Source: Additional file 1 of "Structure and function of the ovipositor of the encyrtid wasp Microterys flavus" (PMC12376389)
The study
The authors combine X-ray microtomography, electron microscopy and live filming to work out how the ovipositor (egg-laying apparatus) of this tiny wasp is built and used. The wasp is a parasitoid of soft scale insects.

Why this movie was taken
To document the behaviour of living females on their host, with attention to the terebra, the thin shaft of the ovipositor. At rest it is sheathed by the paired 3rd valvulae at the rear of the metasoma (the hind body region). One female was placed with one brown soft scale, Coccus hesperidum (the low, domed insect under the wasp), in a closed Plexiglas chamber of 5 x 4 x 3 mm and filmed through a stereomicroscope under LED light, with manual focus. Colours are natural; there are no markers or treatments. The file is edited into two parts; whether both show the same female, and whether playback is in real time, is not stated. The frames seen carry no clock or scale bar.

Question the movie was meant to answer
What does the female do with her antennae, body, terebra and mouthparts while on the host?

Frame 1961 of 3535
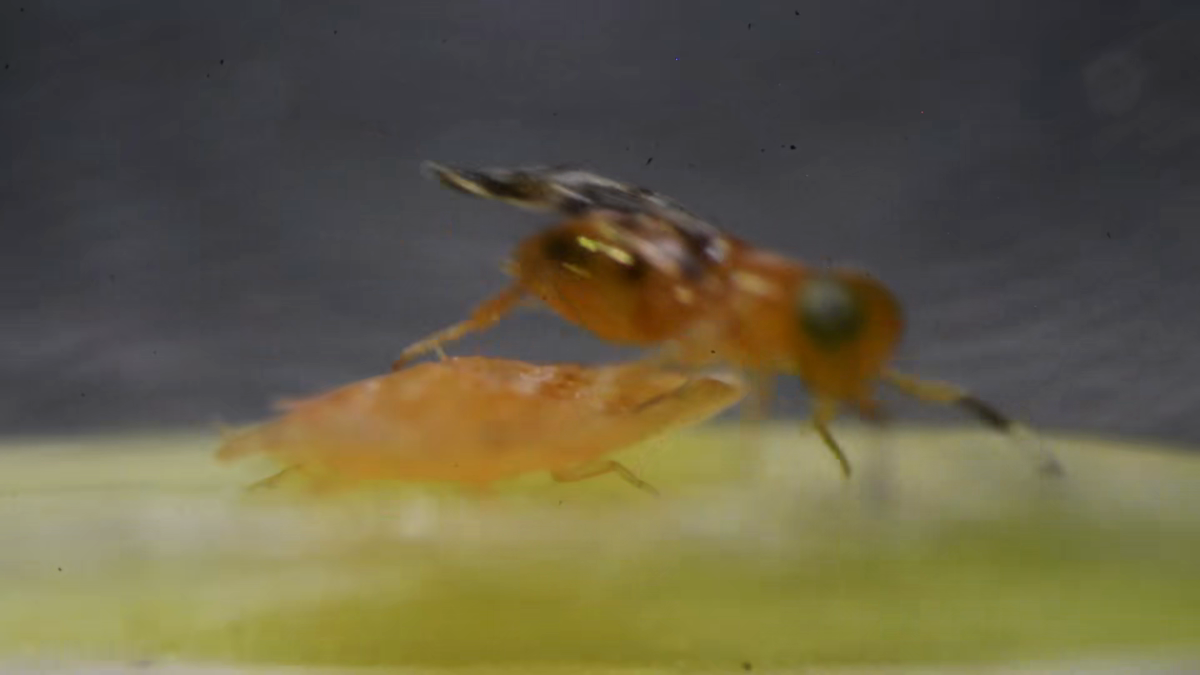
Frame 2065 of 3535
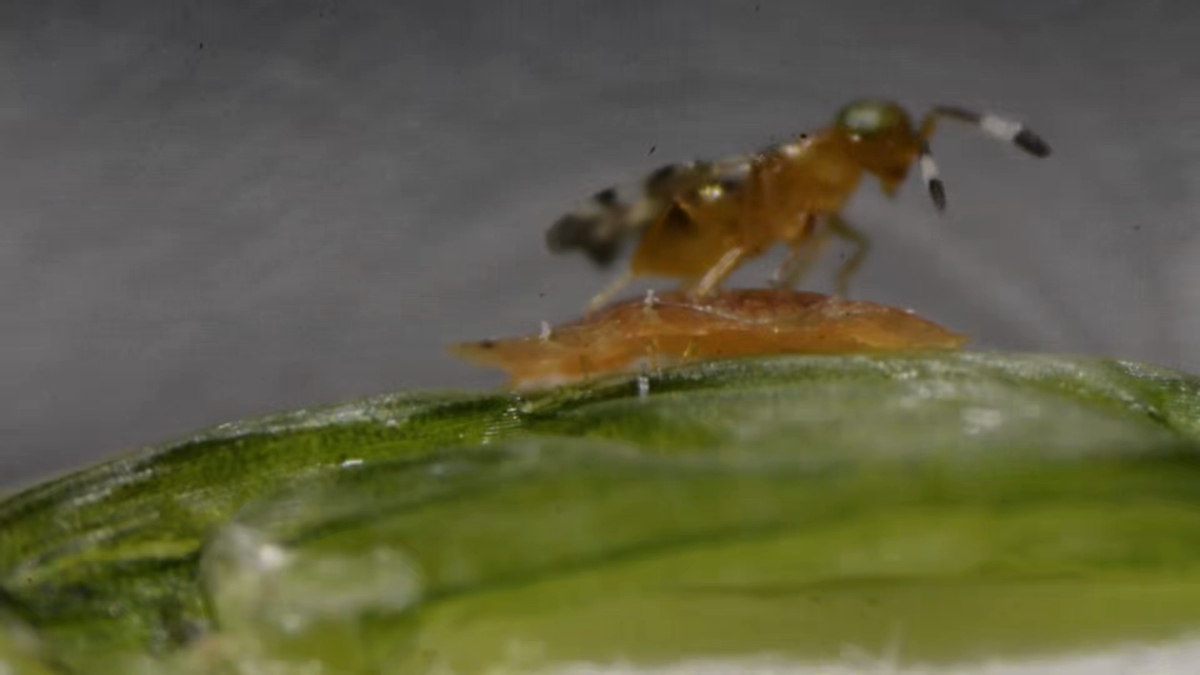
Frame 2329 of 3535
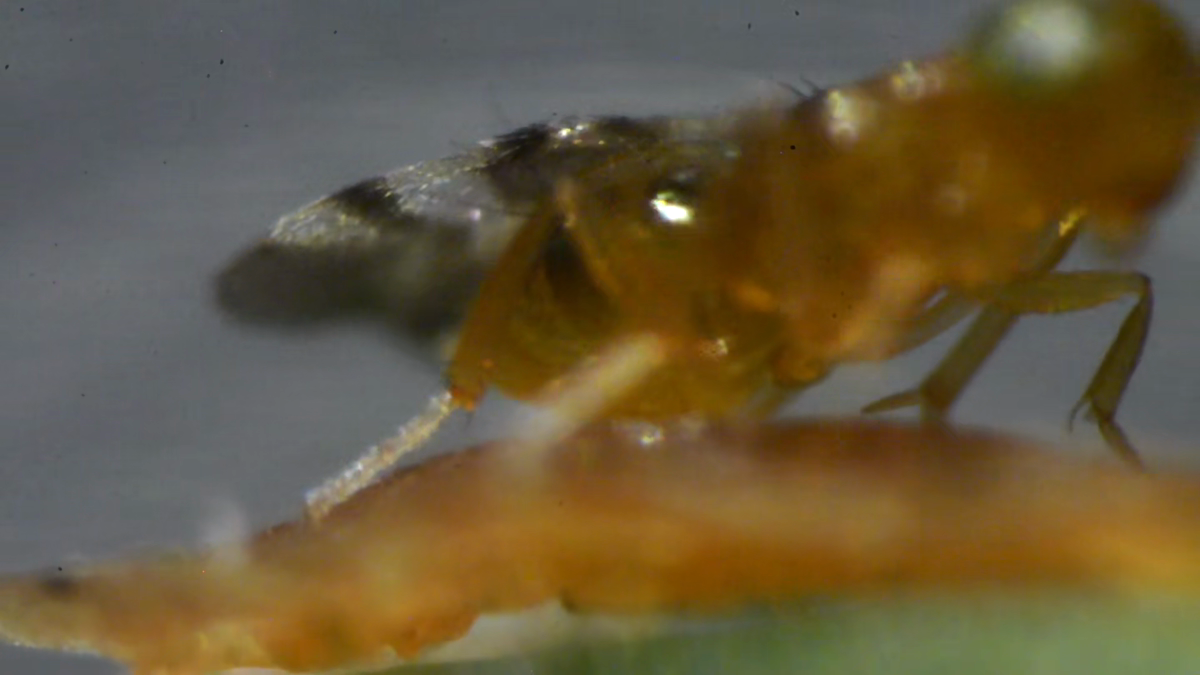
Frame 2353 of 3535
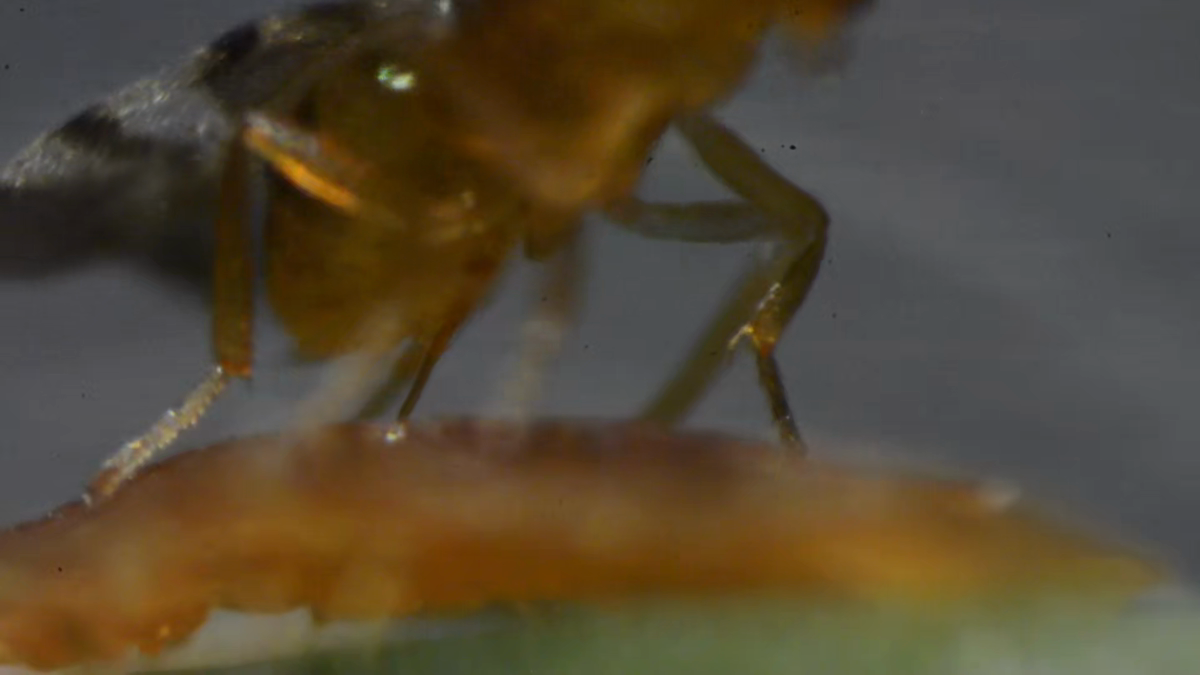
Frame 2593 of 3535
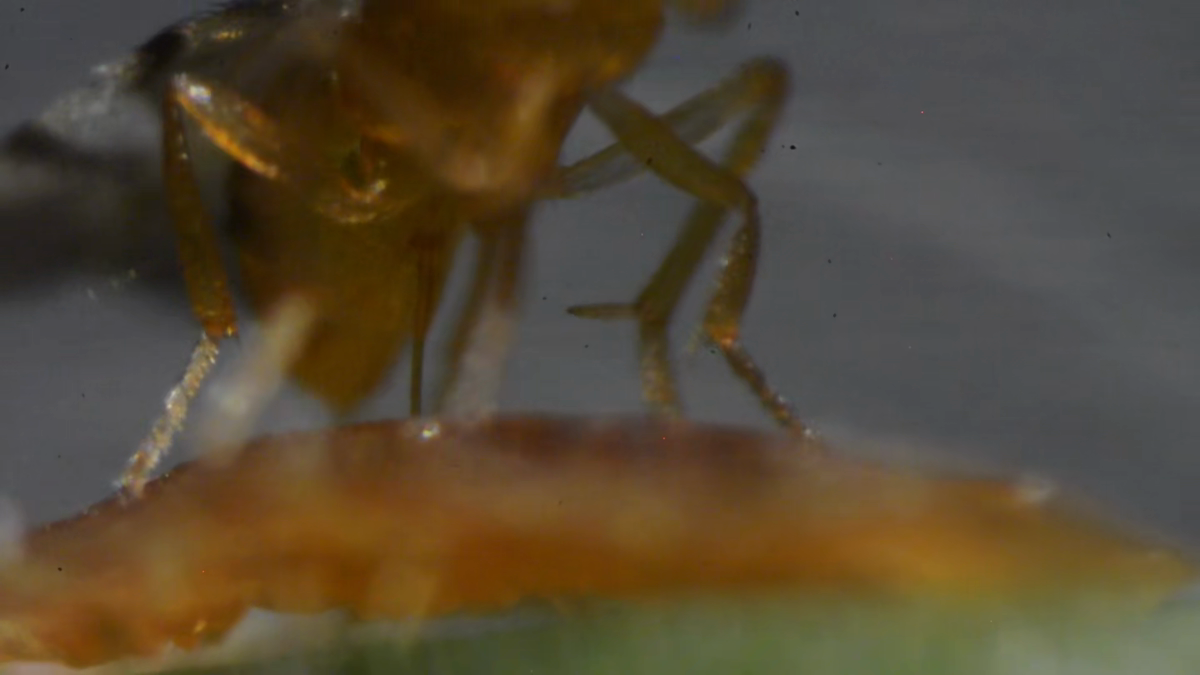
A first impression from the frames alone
Female levers the terebra through a wide arc in one hole before host feeding. Seen: between deep thrusts her stance changes from steep to almost level. The exposed shaft tilts from base toward her tail to base toward her head, while its contact with the host stays at one place. The exposed shaft stays straight. Inference: the tip sweeps an arc inside the host, which could cut a wider feeding wound, break up tissue, spread venom or expose tip sensilla to more tissue. The background does not mention levering, and a straight stab would be enough to lay an egg.

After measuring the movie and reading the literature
Wasp swings its egg-laying shaft before feeding
In one shot of one wasp, before she drinks from a scale insect, the shaft of her egg-laying organ swings through roughly 90 to 110 degrees as seen from the side, about what looks like one hidden entry point; the authors already describe such probing in words, and whether it widens the wound is untested.

What the swing is for cannot be tested here: the tip and hole are never visible, and there is no matched view of an egg-laying female. That comes first, because the first reader's interest lay in function: a wider feeding wound, broken tissue, spread venom or more tissue touched by tip sensilla.

What is seen is one shot of one female. In the 16 of 31 kept frames where the shaft can be fitted, its base leans toward the tail in 8 and toward the head in 8, from +51 to -59 degrees, about 110 degrees as projected, or 87 without the four least secure frames. Deep thrusts separate the swings. Drift and splicing do not explain it; some turning toward the camera may enlarge it.

Two details were wrong. The visible contact moves 121 px along the host's edge, while the lines converge about 48 px lower. A later shot puts its pivot within about 9 px of the same offset from a mark on the host, allowing for magnification. One puncture hidden behind the crest is the simplest inference. Against it, residuals reach 10-11 px and the early and late halves differ by about 13 px; that split is no better than a random one (p = 0.17), so two close holes remain possible. The shaft is also not always straight: it bows at 2191.

The wide swing did not recur. Before feeding, at 2353-2587, 14 of 14 frames lie between -2 and -29 degrees; in later feeding rounds 9 of 9 lie between 3 and 28 degrees, base toward the head. The egg-laying female also changes angle, from 57 to 23 degrees across drilling close-ups, and shifts stance while probing. This weakens the idea that sweeping serves feeding, though the views are not matched.

The paper offers an ordinary account. Wasps insert and withdraw repeatedly while constantly changing body position and insertion angle, and the two feeding females did the same first. Angle and depth are credited mainly to metasoma position. Figure 2g shows one still of this phase; Figures 1 and 7 show anatomy only. A related chalcid swings its metasoma up to 35 degrees to orient an anchored terebra.

What remains new is small: a measured apparent arc and a probable hidden pivot in one animal, for behaviour already reported in words. Filming feeders and egg layers from matched angles, then sectioning the holes, would decide.

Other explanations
(a) Active wound widening or tearing for feeding as the main function: about 0.1. For: the sequence ends in feeding on the wound and later rounds re-enter it. Against: no hole or leak size visible; the wide swing is absent from the last measured shot before the feeding title (14 of 14 frames -2 to -29 deg) and from the later feeding rounds (9 of 9 frames 3 to 28 deg); the egg-laying female also changes angle. Could be a by-product of probing. (b) More than one hole close together: about 0.12. For: worst residual 10-11 px, early and late pivots about 13 px apart. Against: p = 0.17 for the split, overlapping intervals. (c) Turning toward the camera: may exaggerate the angle, untested; it would not alone carry the base from the tail side to the head side of the pivot. (d) Drift, focus or splice: under 0.02. (e) Active bending inside the host: possible, not visible; the bow at 2191 may be passive.

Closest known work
Nearest: PMC12376389, the source paper (opened): the same behaviour and body-position explanation in words. Left as new: only the measured apparent arc and hidden pivot, in one female. PMC10408236 (opened in passages; Lariophagus): metasoma rotated up to 35 deg from the body axis to orient the anchored terebra, plus active bending; differs in concealed host and feeding tube. PMC10894652 (opened in passages; Tamarixia): ovipositor pierces the host's back to make a wound before feeding, assessment proposed to continue during piercing; no shaft angle in passages read. PMC9259650 (opened in passages; Necremnus): stinging, feeding and killing counted; no shaft movement in passages read.

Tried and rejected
Fixed visible contact: rejected, crossing moves 121 px. Drift, splice or focus: rejected. Always-straight shaft: rejected at 2191. Two pivots, early against late: not supported but not excluded (p = 0.17). Repeat of the wide swing in later Part 2 shots: not found (0 of 2 shots). Angle change unique to the feeder: not supported. Equal magnification between shots: not exact, about 0.90 fits best, weakly. Open-access searches for levering or wound enlargement before feeding: no direct match; weak evidence of absence.

